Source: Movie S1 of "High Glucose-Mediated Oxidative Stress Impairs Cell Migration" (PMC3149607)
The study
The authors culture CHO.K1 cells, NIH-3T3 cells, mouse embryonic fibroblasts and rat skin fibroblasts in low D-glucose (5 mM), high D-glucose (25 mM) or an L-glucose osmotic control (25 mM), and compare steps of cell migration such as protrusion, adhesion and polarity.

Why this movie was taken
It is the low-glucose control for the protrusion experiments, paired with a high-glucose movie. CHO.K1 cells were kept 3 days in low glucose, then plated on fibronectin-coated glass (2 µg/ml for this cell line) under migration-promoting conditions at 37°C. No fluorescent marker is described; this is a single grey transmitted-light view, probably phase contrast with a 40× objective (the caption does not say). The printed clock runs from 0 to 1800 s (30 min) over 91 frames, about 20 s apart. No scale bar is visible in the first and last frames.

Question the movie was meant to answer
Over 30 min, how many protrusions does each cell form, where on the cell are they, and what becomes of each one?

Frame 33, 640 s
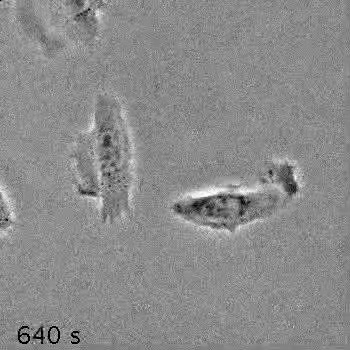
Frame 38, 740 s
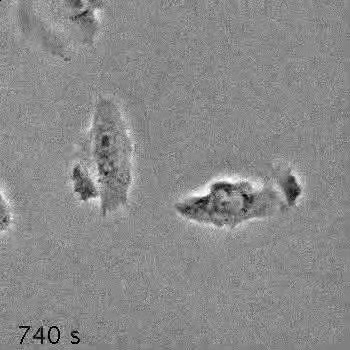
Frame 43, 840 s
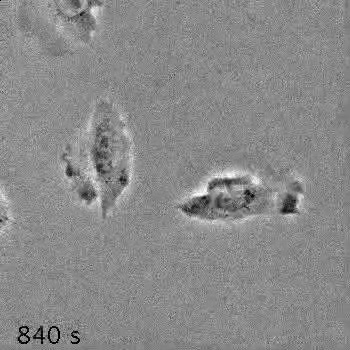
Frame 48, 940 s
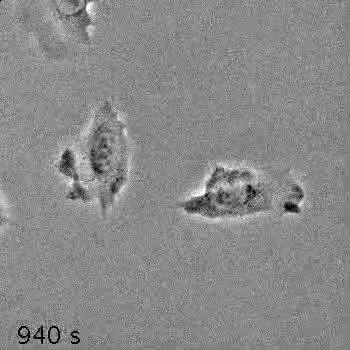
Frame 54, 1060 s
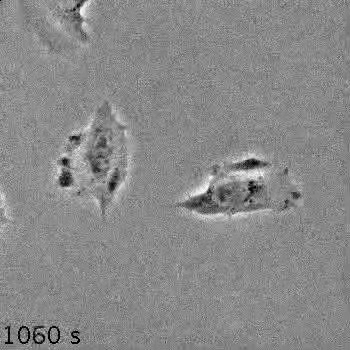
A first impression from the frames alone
A flank ruffle travels along the cell edge and takes over from the original front. Seen: a faint edge appears outside the flank beside the nucleus at about 640 s. It thickens into a dark strip by 840 s, becomes a frontward-shifted spindle by 1060 s and a band reaching the front's upper corner by 1200 s. Part of it remains as the single corner ruffle to 1800 s, while the original front loses its folds from about 1000 s and narrows. Established: excitable Rac/PI3K/actin networks can move laterally along cell margins. Inference: a travelling zone of actin assembly re-steers the cell by sweeping round the edge, instead of one front simply shutting and another opening. Alternatives are passive drag of a folded sheet as the body moves, or separate neighbouring protrusions firing in turn.

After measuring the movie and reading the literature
A side ruffle replaces a crawling cell's front
In one low-glucose hamster cell a new ruffling sheet on the flank took over as the old front went quiet, and its ruffling lit up at successive near-fixed spots, a known way for cells to turn, and not one steadily travelling ruffle.

What could not be tested comes first: no label reports actin, Rac or PI3K, and the paired high-glucose movie is too pale for the same kymograph. The measured claim rests on one event in one cell.

In that cell, a protrusion that began on the flank does replace the front. A faint edge appears beside the nucleus at 640-680 s, separates as a dark spindle by 1040-1080 s and becomes a band reaching the upper corner by 1100-1200 s; one corner ruffle remains at the end. Meanwhile the old front fades: flank against front darkness is 42/79 at 880 s, 61/25 at 1060 s and 83/9 at 1180 s, at three thresholds alike in trend. The body does not drag a fold forward: the corrected nucleus track moves about 4 px frontward while the ruffle centroid moves 68 px. My earlier track, showing a fixed nucleus, was wrong.

One ruffle sliding along the margin fits poorly. Several peaks coexist in 30 of 30 frames, against 0 of 30 for a synthetic steady traveller. Through the hand-over (980-1220 s) three fixed sites explain 0.98 of the signal and one freely moving peak 0.85; the synthetic traveller gives the reverse. A fold already sat at the old front's upper corner before the flank band arrived, so the final corner ruffle is partly a merger. The sheet's rear end later flares and dies, one site fires twice, and after 1660 s the corner ruffle spreads back rearward.

Some evidence goes the other way. Sites switch on in frontward order, one peak slides 10 px in a minute, and three sites fit less well over the longer window (0.91). In the second cell the flank patch drifts fairly smoothly toward the tip, although the tip lights separately while the patch is still there. A travelling zone laid over standing sites is not excluded. 

Repeats are weak: flank-then-front succession in 2 of 2 whole cells here; by eye one arm-side lobe among two high-glucose cells; and in the paxillin movie a front splitting into two lobes, without a hand-over.

My reading is a new flank lamellipodium whose ruffling switches on at neighbouring sites, the end next to the old front winning. Coupling and competition are inferred.

The paper arrows this flank protrusion at 22 min in Fig 2A but does not discuss the hand-over. Take-over by a new lamellipodium and laterally travelling, splitting protrusions are already described (PMC3914813). The event is real but ordinary.

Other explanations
1. One continuously travelling assembly zone (first reader). For: monotonic centroid, ordered onset, sliding stretch, second cell's drifting patch. Against: 30 of 30 frames with several peaks, fixed-site fit, prior corner fold, rear flare, rearward spread. A travelling zone superimposed on standing sites is not excluded. About 22%. 
2. Fully independent protrusions. For: fixed sites. Against: reciprocal crossfade and connected band, though one crossfade cannot prove coupling. About 10%. 
3. Passive drag by the body. The corrected nucleus track moves 234.6 to 238.8 px in x between 980 and 1580 s, and 17 px up from 196 to 179 px between 980 and 1680 s, while the ruffle centroid moves 68 px frontward. Body motion can account for part of the outward shift, not for the frontward one. About 3%. 
4. Drift, focus or compression artefact: not supported.

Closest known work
Nearest: PMC3914813, Formation of Transient Lamellipodia (passages opened). It states that a stabilised lamellipodium 'can take over the lead and determine the direction of cell motion', that protrusions travelling along the perimeter have been observed, and cites bulges that split and travel laterally in different directions (Machacek & Danuser V-state). Same: take-over, splitting, lateral spread. Differs: model paper, other cells. Left as new: only the site-by-site description of one CHO cell. 
PMC5436877 (passages opened): competing lamellipodia in melanoma cells, one growing as another shrinks. Same: crossfade. Differs: compartment model, no lateral motion. 
PMC7380942 (passages opened): Rho GTPase waves running from front to rear through the cell; different. 
PMC3305346 (abstract only): Dictyostelium curvature waves. 
Welf/Haugh and Machacek & Danuser originals are leads from memory; the ids tried were not available.

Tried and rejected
My first nucleus track was wrong: whole-pixel frame-to-frame steps hid slow motion and showed a falsely fixed nucleus; replaced by a subpixel 5-frame track. Its cluster check agrees (x 249 to 256 over 900-1800 s); the direct fixed-template match decays to 0.6 by 1560 s and was not relied on late. Lag correlation of profiles does not discriminate: lag-1 shifts are nearly all 0 or +1 px and lag-3 hits the search limit. Body-included column kymographs were contaminated by halo. The left-cell kymograph has body contamination at 860-1180 s and in scattered later frames, so the fixed-site fit was not run there. The first synthetic control lacked the component mask; a check repeats it with real background noise and a size filter. The 10 um bar spans about 62 movie px, which implies implausibly small cells, so speeds stay in pixels. No darkness kymograph on S2: too pale. The first reader's proposed paired-movie kymograph is therefore only half done.

